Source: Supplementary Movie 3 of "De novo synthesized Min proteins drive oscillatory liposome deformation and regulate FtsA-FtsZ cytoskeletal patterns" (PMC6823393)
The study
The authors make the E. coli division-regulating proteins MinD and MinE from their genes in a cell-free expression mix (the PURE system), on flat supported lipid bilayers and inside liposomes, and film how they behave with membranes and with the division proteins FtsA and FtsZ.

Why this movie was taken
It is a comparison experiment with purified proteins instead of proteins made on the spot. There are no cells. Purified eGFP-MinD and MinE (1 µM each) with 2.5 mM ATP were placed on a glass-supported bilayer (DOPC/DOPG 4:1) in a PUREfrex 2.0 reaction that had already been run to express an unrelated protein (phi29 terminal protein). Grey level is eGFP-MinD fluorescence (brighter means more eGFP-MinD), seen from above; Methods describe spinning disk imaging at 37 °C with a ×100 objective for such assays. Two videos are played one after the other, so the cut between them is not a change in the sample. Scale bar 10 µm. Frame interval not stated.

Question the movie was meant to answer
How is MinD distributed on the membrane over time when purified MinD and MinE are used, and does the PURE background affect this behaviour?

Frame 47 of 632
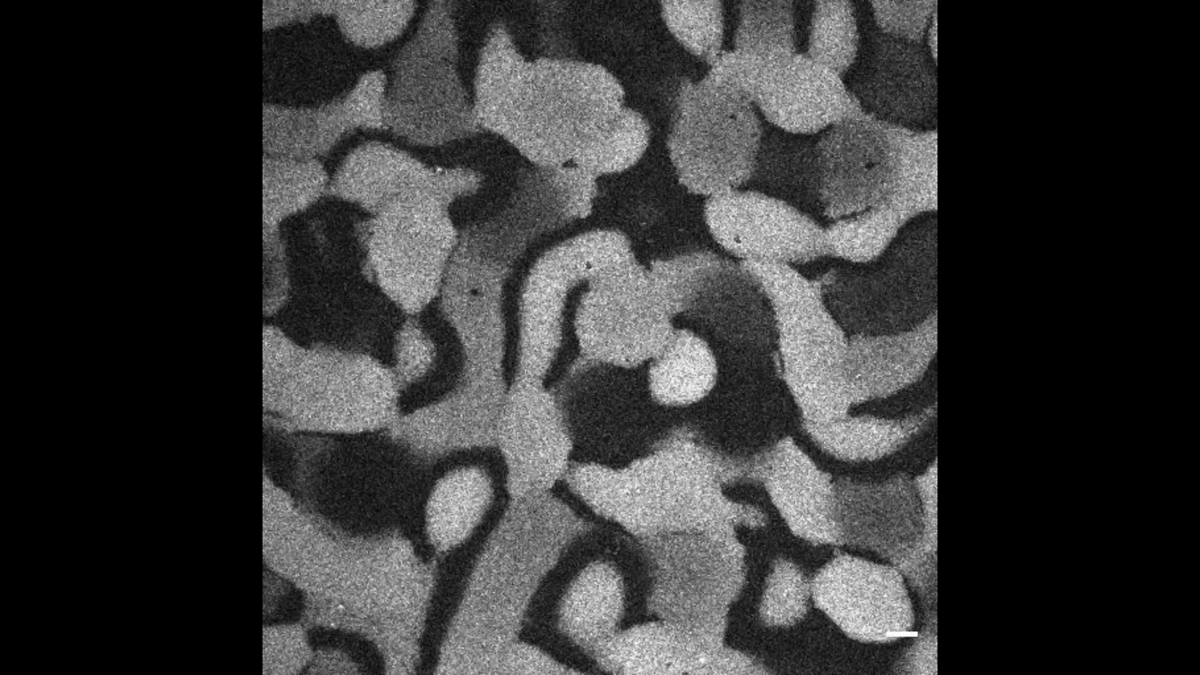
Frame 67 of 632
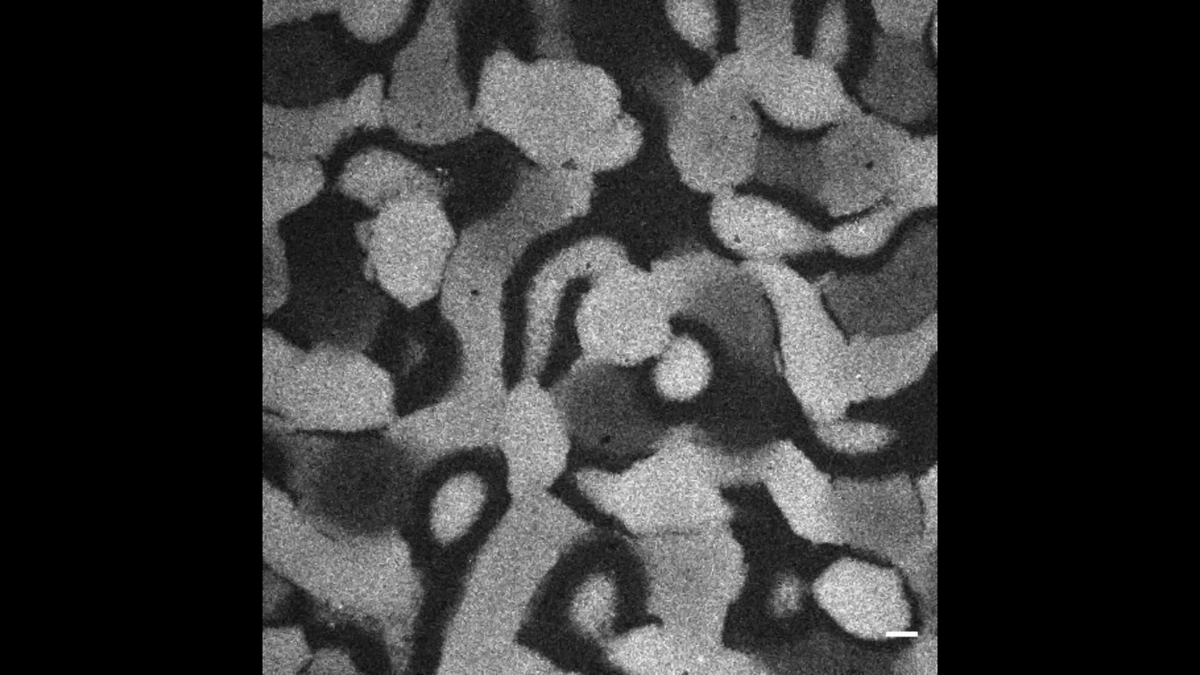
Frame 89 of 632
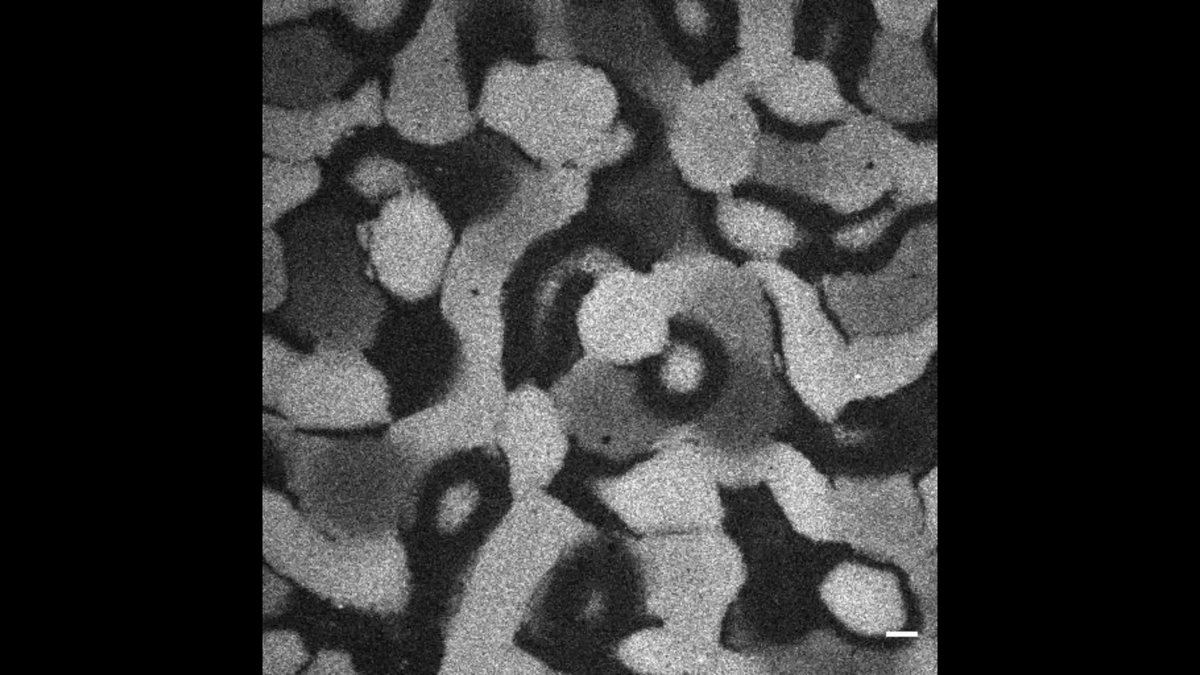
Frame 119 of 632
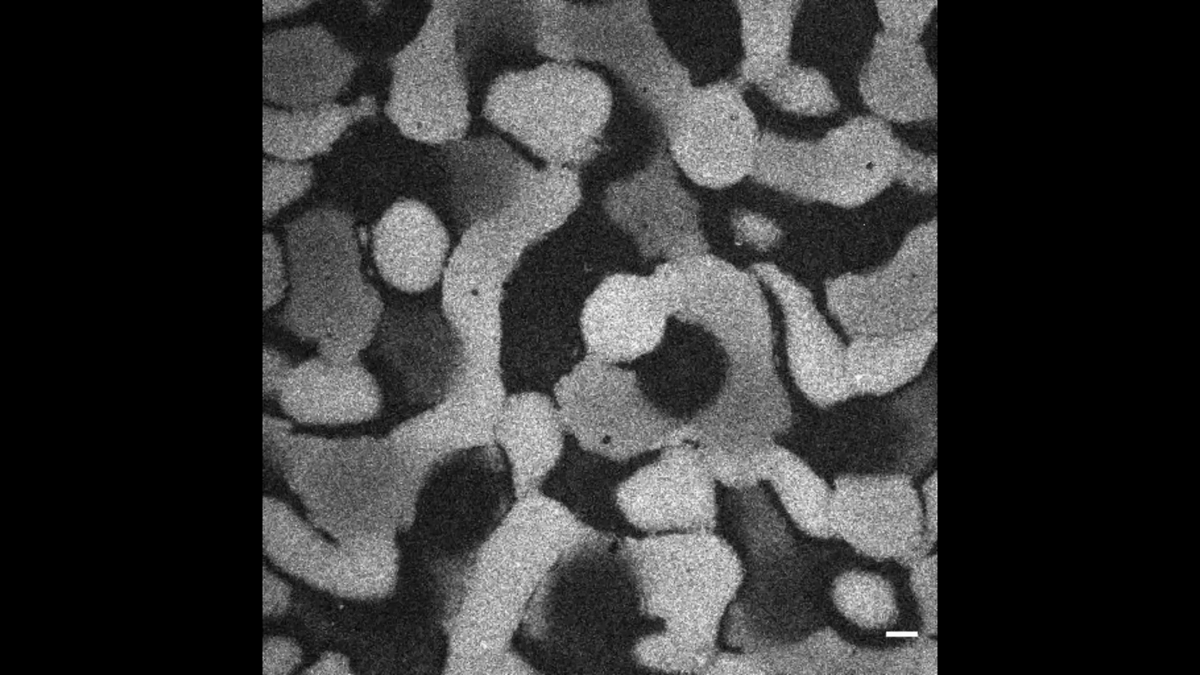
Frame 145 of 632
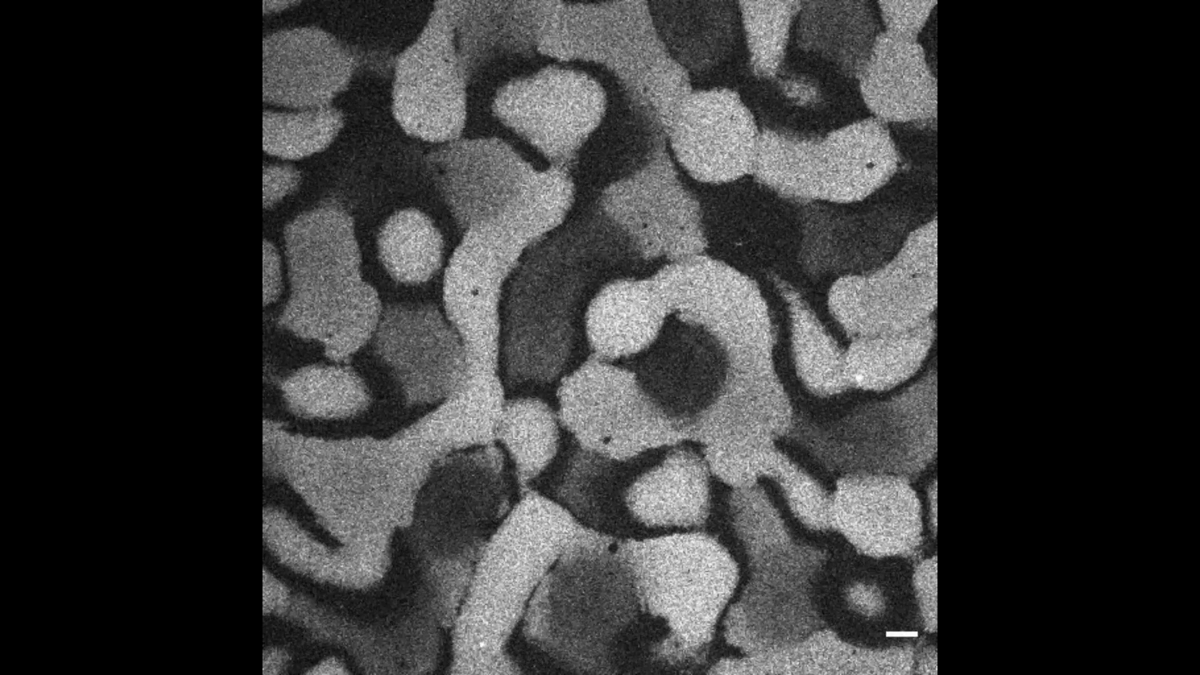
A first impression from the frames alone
Clearing is gradual in space, but refilling happens in blocks with sharp time jumps at fixed borders. Seen: the central oval shrinks from its rim over about 47-119. Haze loads just outside its moat by about 67-97, then stops at a border that stays put. The whole interior, whose rim was cleared long before its middle, then refills almost together near 145. Two neighbouring strips of membrane therefore refill tens of frames apart, and the border between them stays sharp to about 193. The left-hand and upper holes refill in a similar way as discs. Inference: a local refractory timer set by lingering MinE should give a graded refill. A sharp border plus a synchronous interior points to a collective threshold, such as shared MinD/MinE in the solution above each hole or autocatalytic loading that switches a whole domain. I do not know of a standard description of this.

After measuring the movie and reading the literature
Min patches shrink gradually, then refill as blocks
In the standing Min-protein pattern filmed here, bright patches were eaten away from the rim inwards, but in 11 of 12 measured patches the hole filled in again in a much narrower time window, whereas in travelling waves refilling simply followed clearing.

What is not tested comes first: MinE and the solution were not imaged, chamber height was not varied, and standing patterns were available in only two fields. What follows is a timing pattern, with its cause inferred.

MinD binds the membrane cooperatively and MinE strips it off. In this recording a bright MinD patch is eaten from its rim until a last spot disappears, and the hole later brightens nearly as one piece. I timed when each pixel went dark and came back, after removing repeated frames. Among 12 patches that shrank from all sides, refilling took less time than clearing in 11, and the slope of refill time on clearing time was below 0.4 in all 12; medians were 10 against 29 frames. The three holes named by the first reader are consistent, and a second threshold gives 12 of 13. Borders are less tidy than described: half of the rays, 458 of 911, met a clear jump, many others were gradual or ended at bright membrane, and clearing time often changed there too.

The most useful control is the pattern type. Slope is 0.93 in the travelling recording and 0.30 in the standing one. In Movie 2 one field goes from 0.95-0.97 at 3 h, travelling, to 0.32-0.35 at 4 h, standing. It is a majority behaviour, not a rule: about a third of standing windows have slopes of 0.4 or more, and 10% exceed 0.8. Coarser analyses gave intermediate slopes, and one that mixed cycles gave 0.94.

A fixed clock starting at each point when it clears is rejected in these patches; that part of the inference stands. A special collective threshold is not shown. In a bare reaction-diffusion model, one of three patterned cases gave broad births with converging clearing, median slope 0.05; two gave 0.64 and 0.86. So an added threshold may not be needed, but the model does not settle it. I infer, without direct evidence, that dissolved protein synchronises each hole while the membrane state keeps neighbours apart.

The source paper labels the pattern standing waves and shows stills, one with a sharp-edged dark hole, but measures only the period. The nearest paper opened, PMC8175580, describes fronts moving from low- into high-density regions and patches oscillating as a whole. What is left is a simple timing number that separates standing from travelling waves in these recordings.

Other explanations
1. Fixed local timer set by lingering MinE, as the sole rule (about 5%). For: travelling waves fit it (0.93), and some standing windows do. Against: slope below 0.4 in 12 of 12 islands; rim dark time 67 against centre 49. A MinE-dependent release that is not a fixed timer remains open.

2. Special domain-wide threshold or switch beyond the standard scheme (about 12%). For: near-synchronous interior, some steep borders, similar lags. Against: one of three patterned model cases gave it without such a switch; the other two did not settle it. The similar lag does not separate this from a shared oscillation period.

3. Artefact of display, repeats, bleaching, compression or threshold (about 2%). Against: repeats removed, mean grey 53.6-56.0 before frame 305, two thresholds agree, and travelling waves treated the same way give slope near 1. The corrupted frames from 305 were excluded.

4. Fixed membrane defects set the borders (about 3%). Against: the same field in Movie 2 changes from travelling to standing. Not tested by registering borders over cycles.

The reader's refuter, a border coinciding with an earlier jump in clearing time, is partly met: 164 of 911 rays met already bright membrane and clearing time often changed across refill steps (-52 to +20 frames). By eye in kymographs some borders sit where clearing began between two islands. The other refuter, refill rising smoothly with clearing inside holes, is met only weakly (slope about 0.3).

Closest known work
Nearest: PMC8175580 (opened, passages only). Standing wave chaos in flat chambers, with fronts moving from low-density towards high-density regions; large patches that oscillate as a whole; lateral and vertical bulk transport; model predicts standing wave chaos at low E:D for large bulk. Same: front-like invasion of patches and in-phase patches. Differs: chamber height controlled; no clear-against-refill timing in the passages read. What is left as new is only the per-pixel comparison of clearing and refill time and its contrast between standing and travelling patterns.

PMC8155659 (opened, passages only): standing waves of a MinD mutant on flat bilayers, zones occupied in a switch-like manner, MinE following MinD. Differs: mutant; no such timing in passages read.

PMC3854456 (opened, passages only): model with persistent MinE action; standing and travelling patterns; in-cell pole-to-pole oscillation as a standing wave.

PMC9177070 (opened, passages only): travelling/standing mode selection in artificial cells.

PMC5217063 and PMC6117030: seen in searches, not opened.

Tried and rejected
Results that went against the reading or were set aside: watershed catchments of the clearing map gave a median slope of 0.54 and several near 1 (threshold 55); they mix several blocks, but also contain truly graded refill. A first window test gave 0.55 in standing against 0.97 in travelling waves. The disc test on Movie 2 over several cycles gave a median slope of 0.94; it mixes cycles, and the single-cycle version left one island, slope 0.18, and none in two later windows. It was replaced by the single-cycle window slope.

The ray test (22 islands, lag 52±8) capped refill span at 12 by construction, so its refill span is not used. Absolute time was not assigned to recording 1, because the interval is unstated. A first simulation had too coarse a step and formed no pattern; in the second, three of six cases formed no strong pattern and two of the other three had slopes of 0.64 and 0.86.

